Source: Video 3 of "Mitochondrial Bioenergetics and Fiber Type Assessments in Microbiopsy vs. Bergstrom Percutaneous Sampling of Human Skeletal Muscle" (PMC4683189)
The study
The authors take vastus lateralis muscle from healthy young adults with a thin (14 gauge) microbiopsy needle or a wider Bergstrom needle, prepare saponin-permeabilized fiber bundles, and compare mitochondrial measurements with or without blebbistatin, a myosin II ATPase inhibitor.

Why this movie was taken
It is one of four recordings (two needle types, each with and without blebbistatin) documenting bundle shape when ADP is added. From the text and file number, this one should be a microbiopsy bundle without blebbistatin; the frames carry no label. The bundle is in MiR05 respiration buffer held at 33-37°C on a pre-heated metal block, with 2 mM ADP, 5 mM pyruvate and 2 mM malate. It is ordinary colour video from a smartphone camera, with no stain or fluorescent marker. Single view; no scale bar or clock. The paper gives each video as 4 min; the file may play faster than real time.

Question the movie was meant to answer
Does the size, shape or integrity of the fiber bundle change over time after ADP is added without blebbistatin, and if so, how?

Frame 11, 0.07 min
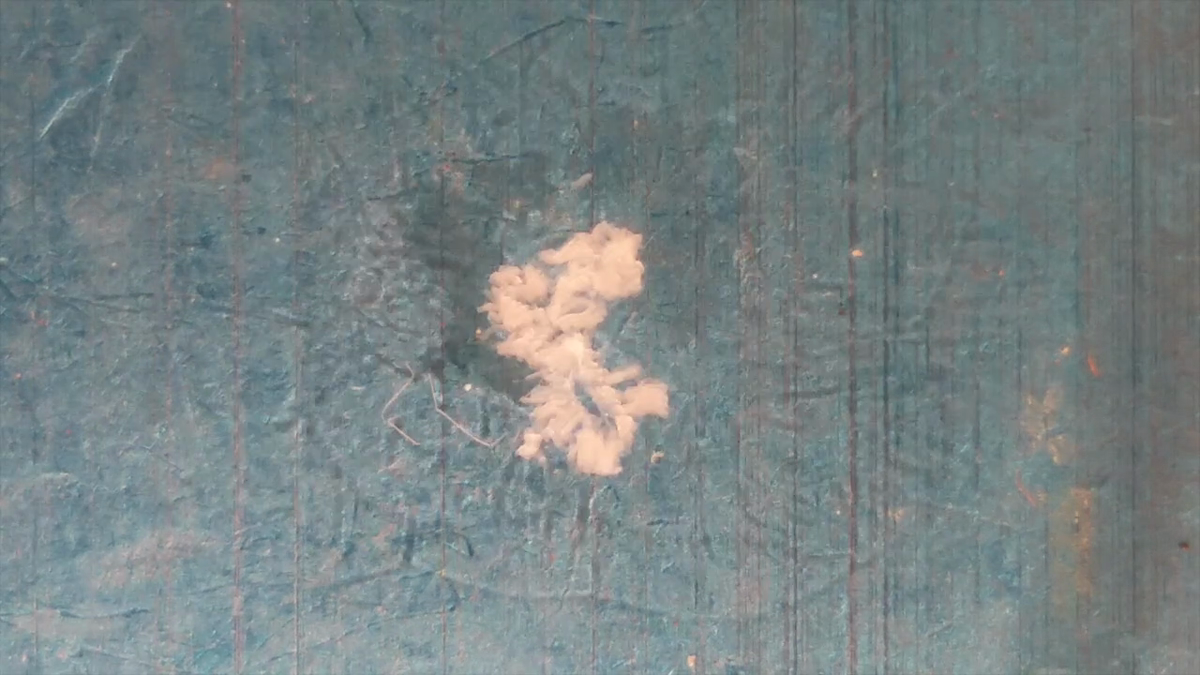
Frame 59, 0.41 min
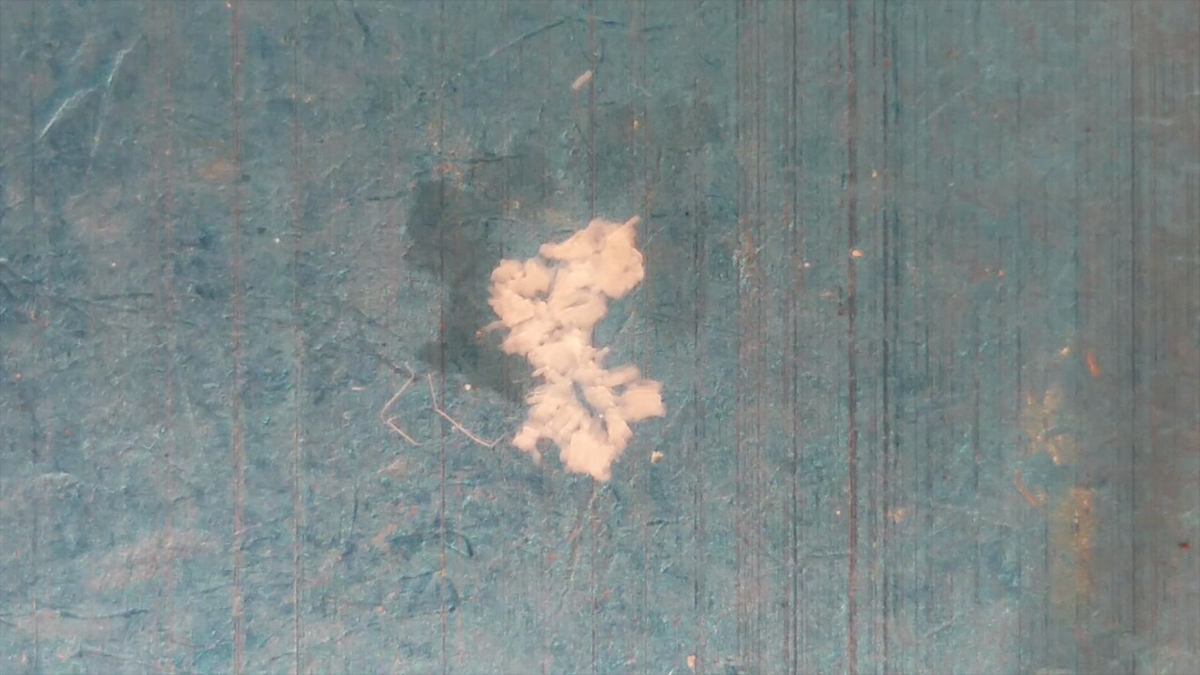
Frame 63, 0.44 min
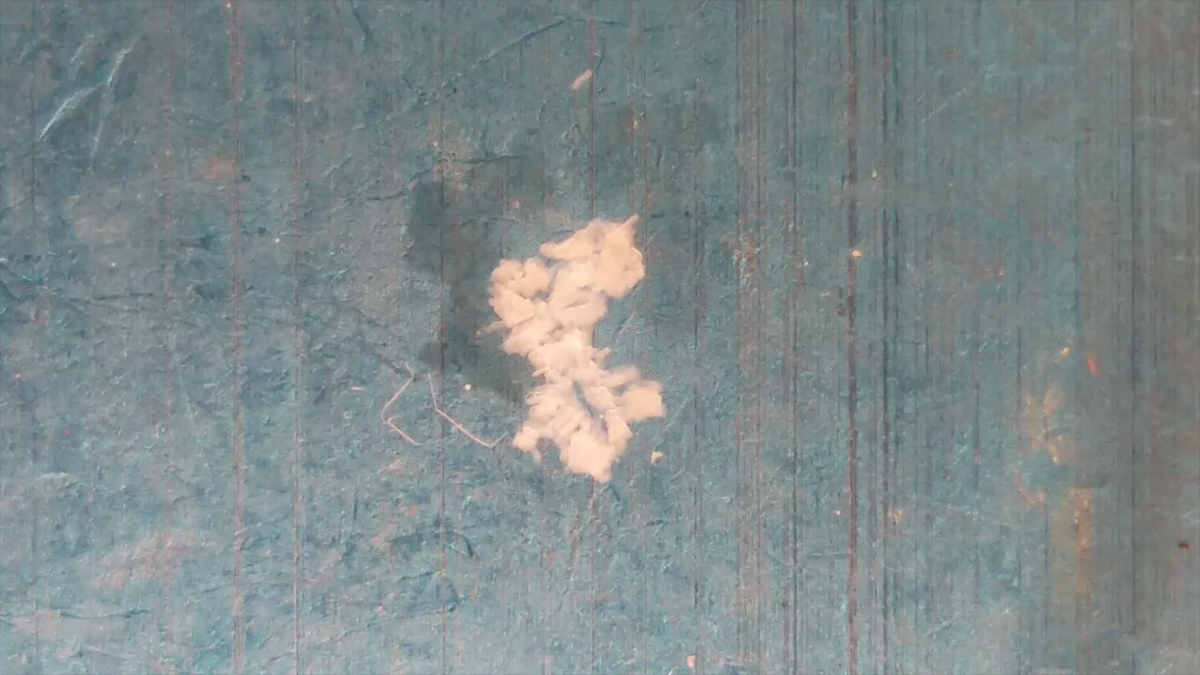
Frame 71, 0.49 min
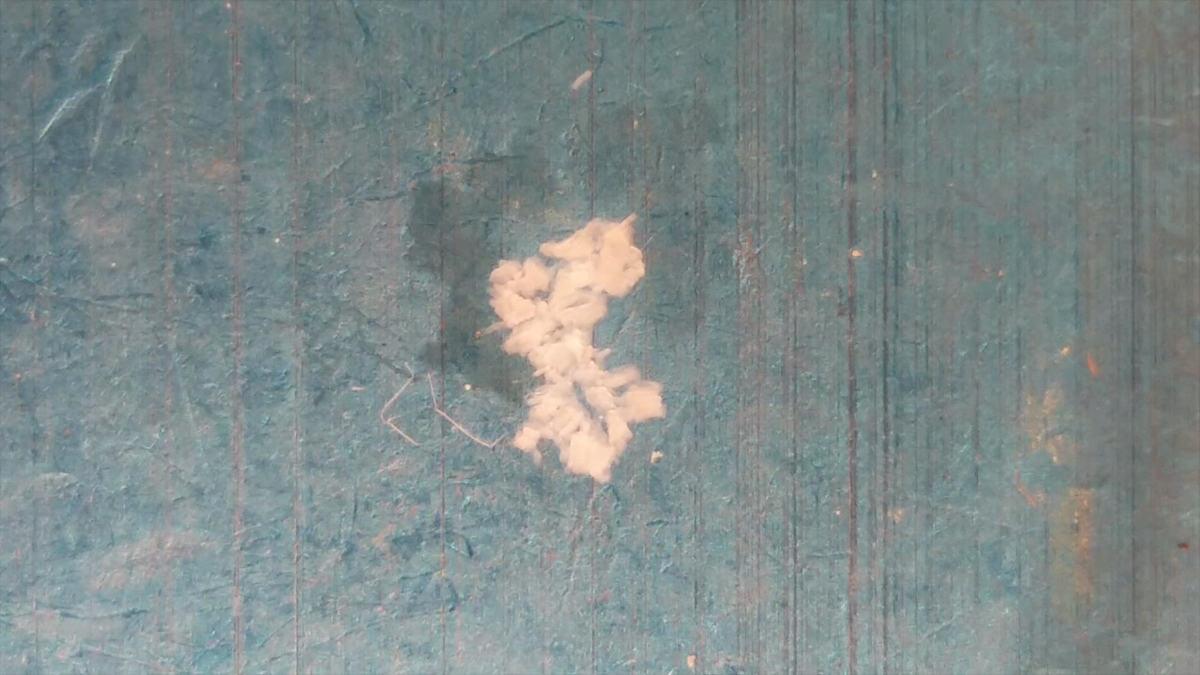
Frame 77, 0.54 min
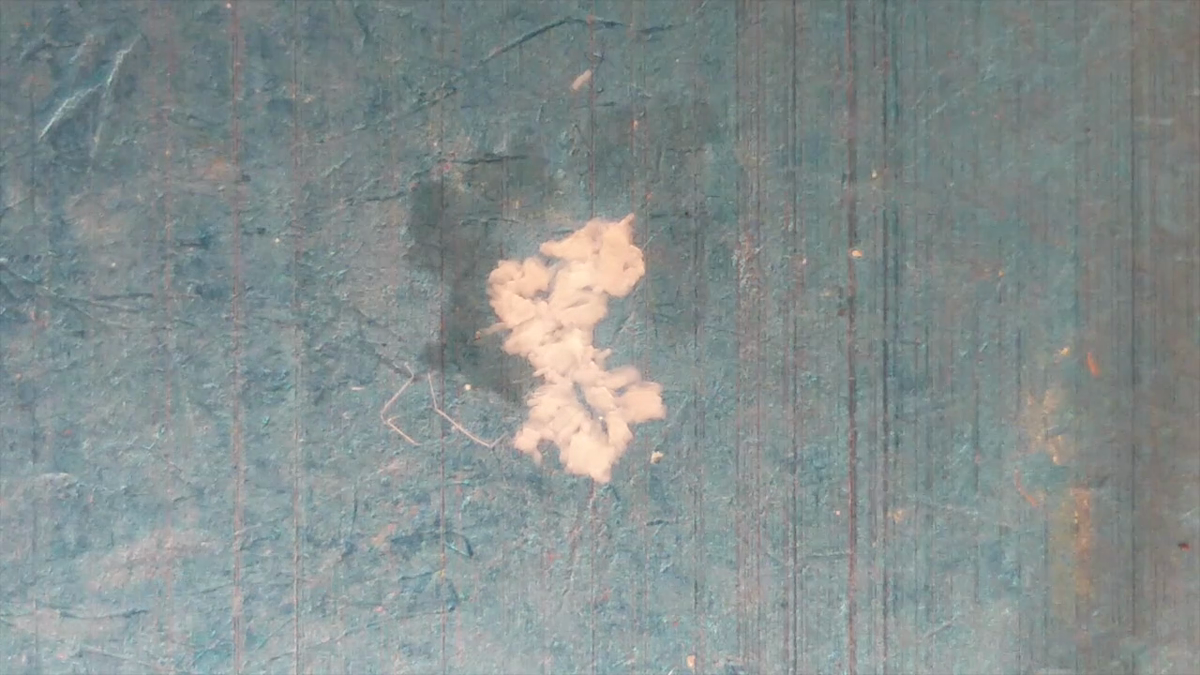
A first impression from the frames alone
The bundle lengthens for about 30 s after ADP before it turns round and shortens. Seen: after the ADP drop merges, the bundle narrows slightly, lengthens by about 7% to a plateau near 0.6 min, then shortens steadily. The loose piece beyond the upper lobe has almost stopped by about 0.34 min, yet lengthening continues, so bulk flow is a poor explanation for its later part. Known: fibers washed in ATP-free buffer tend toward rigor; ATP made from ADP by mitochondria or adenylate kinase detaches cross-bridges and later permits cycling, while ADP and strongly bound heads help activate thin filaments. Inference: the delay may record a passage from rigor release to partial activation, making bundle length a crude readout of local ATP/ADP history. Elastic recoil of teased fibers followed by unrelated creep is a serious alternative.

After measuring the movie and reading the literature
Muscle clump lengthens briefly before it contracts
In one of four films, a clump of permeabilized human muscle fibers lengthened by about 5-7% for half a minute after an ADP drop landed and then shrank; the cause is untested, and the drop having just pulled the clump open is a likelier reason than a chemical change in the fibers.

The control that would decide this finding, a drop of buffer without ADP, was not filmed; nor was ATP regeneration blocked. The cause of what follows is therefore untested.

What is seen, in 1 of 4 films, is a folded clump of permeabilized human muscle fibers that lengthens before it contracts. Its longest diameter rose from 253 to 271 px between frames 21 and 81 (7%) and later fell to 240 px. Both ends moved outwards by about 9 px, background drift was half a pixel or less, and the gain survives background-relative thresholds and removal of a thin spike (5-7%). Motion inside the tissue agrees, at +6.9%. The clump begins narrowing at about 30 s while its length is still on the plateau.

The sequence did not repeat in 0 of 3 other films (that is, none showed it). The other bundle without blebbistatin shrank almost at once; the microbiopsy bundle with blebbistatin did not lengthen; the Bergstrom bundle with blebbistatin shortened slightly, then lengthened 20% and stayed long. Each condition is a single bundle.

I favour handling, at about 50%. As the drop merged, the clump's visible extent jumped from about 219 to 265 px, its lower end sprang back, and it later crept outwards (hand readings). In the other three films the drop shifted the bundle but changed its length by 3% or less. Strain was greater across the fiber-like texture than along it, 4.8 against 2.5%, as if gaps were opening. Several measurements weigh against this. Length was almost flat while flow was fastest; lengthening continued 5-10 s after a loose piece stopped drifting; texture lengthened along its own direction too; and all four bundles received a drop while only one lengthened promptly. Delayed recoil is thus inferred, not shown.

Release of rigor by ATP made from the ADP remains possible (about 10%). Blebbistatin need not prevent such release (established knowledge), so the second film could fit, but the first and fourth do not fit simply. Warming is a confounder, since filming began about 5 s after first exposure to 37 C. Local tilt is not excluded: one shadow edge stayed still and another moved 6 px.

The paper reports progressive contraction without blebbistatin and none with it. Figure 1 shows end-point stills and Figure 2 respiration. ADP-driven tension at low calcium is known in cardiac strips (PMC9737397), and slow MgADP activation in single sarcomeres (PMC4453107). I found no report of lengthening first, but the group's earlier papers could not be read. What remains new is one unreplicated shape change of modest interest.

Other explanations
(1) ATP made from ADP releases rigor, then activation shortens the bundle (~12%). FOR: ~10 s delay, lag behind flow; wash buffer recipe lists no ATP; Video 2 with blebbistatin also lengthens; some along-texture strain. AGAINST: Video 1 (-BLEB) and Video 4 (microbiopsy, +BLEB) do not lengthen; more strain across than along texture; rigor before the drop not shown; no force, ATP or sarcomere length.
(2) Warming, hydration or swelling (~15%). FOR: filming began ~5 s after first exposure to 37 C following storage at 4 C; optical-flow area rises ~5-7% in the first 25-30 s. AGAINST: width does not grow; mask area rises only ~2-3%; not seen in Videos 1 and 4.
(3) Tilt or settling of a raised clump (~10%). FOR: the shadow is offset and its lower edge moves 6 px during lengthening. AGAINST: its left edge stays within 2 px to frame 95, so uniform settling is small; local tilt is not excluded.
(4) Drift, zoom, exposure, threshold (<5%): against, checks.
Remainder: mixed or other.

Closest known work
PMC4683189 (source, opened): same film and its later contraction; the early lengthening is not described in what I read.
PMC9737397 (opened, passages): nearest mechanism paper. MgADP raises tension at low Ca2+ in permeabilized porcine myocardium, less with an ATP-regenerating system; explains later ADP contraction but is steady-state cardiac force, no transient lengthening.
PMC4453107 (opened, passages): MgADP activation of isolated rabbit sarcomeres, with force rising slowly over tens of seconds; fits a slow contraction, says nothing in the passages read about lengthening first.
PMC5008834 (opening only): rigor fiber mechanics without ATP.
The group's earlier bundle papers (Perry 2011, 2012, cited by the source) could not be read. Left as new: only one unreplicated 5-7% lengthening before contraction, with untested cause.

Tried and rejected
Camera drift and brightness steps: do not remove the effect. Bulk drag alone: insufficient. Video 4 Feret/area jumps in a check: fragments joining and leaving the mask; optical flow and all-fragment masks used instead. Frames 1-9 masks contaminated by pipette and drop; hand readings only. Shadow as height gauge: left edge still, lower edge moves, so inconclusive for tilt. Fiber-direction strain: coarse proxy, wide scatter. An earlier draft called this an artefact; withdrawn because no buffer-only control exists.

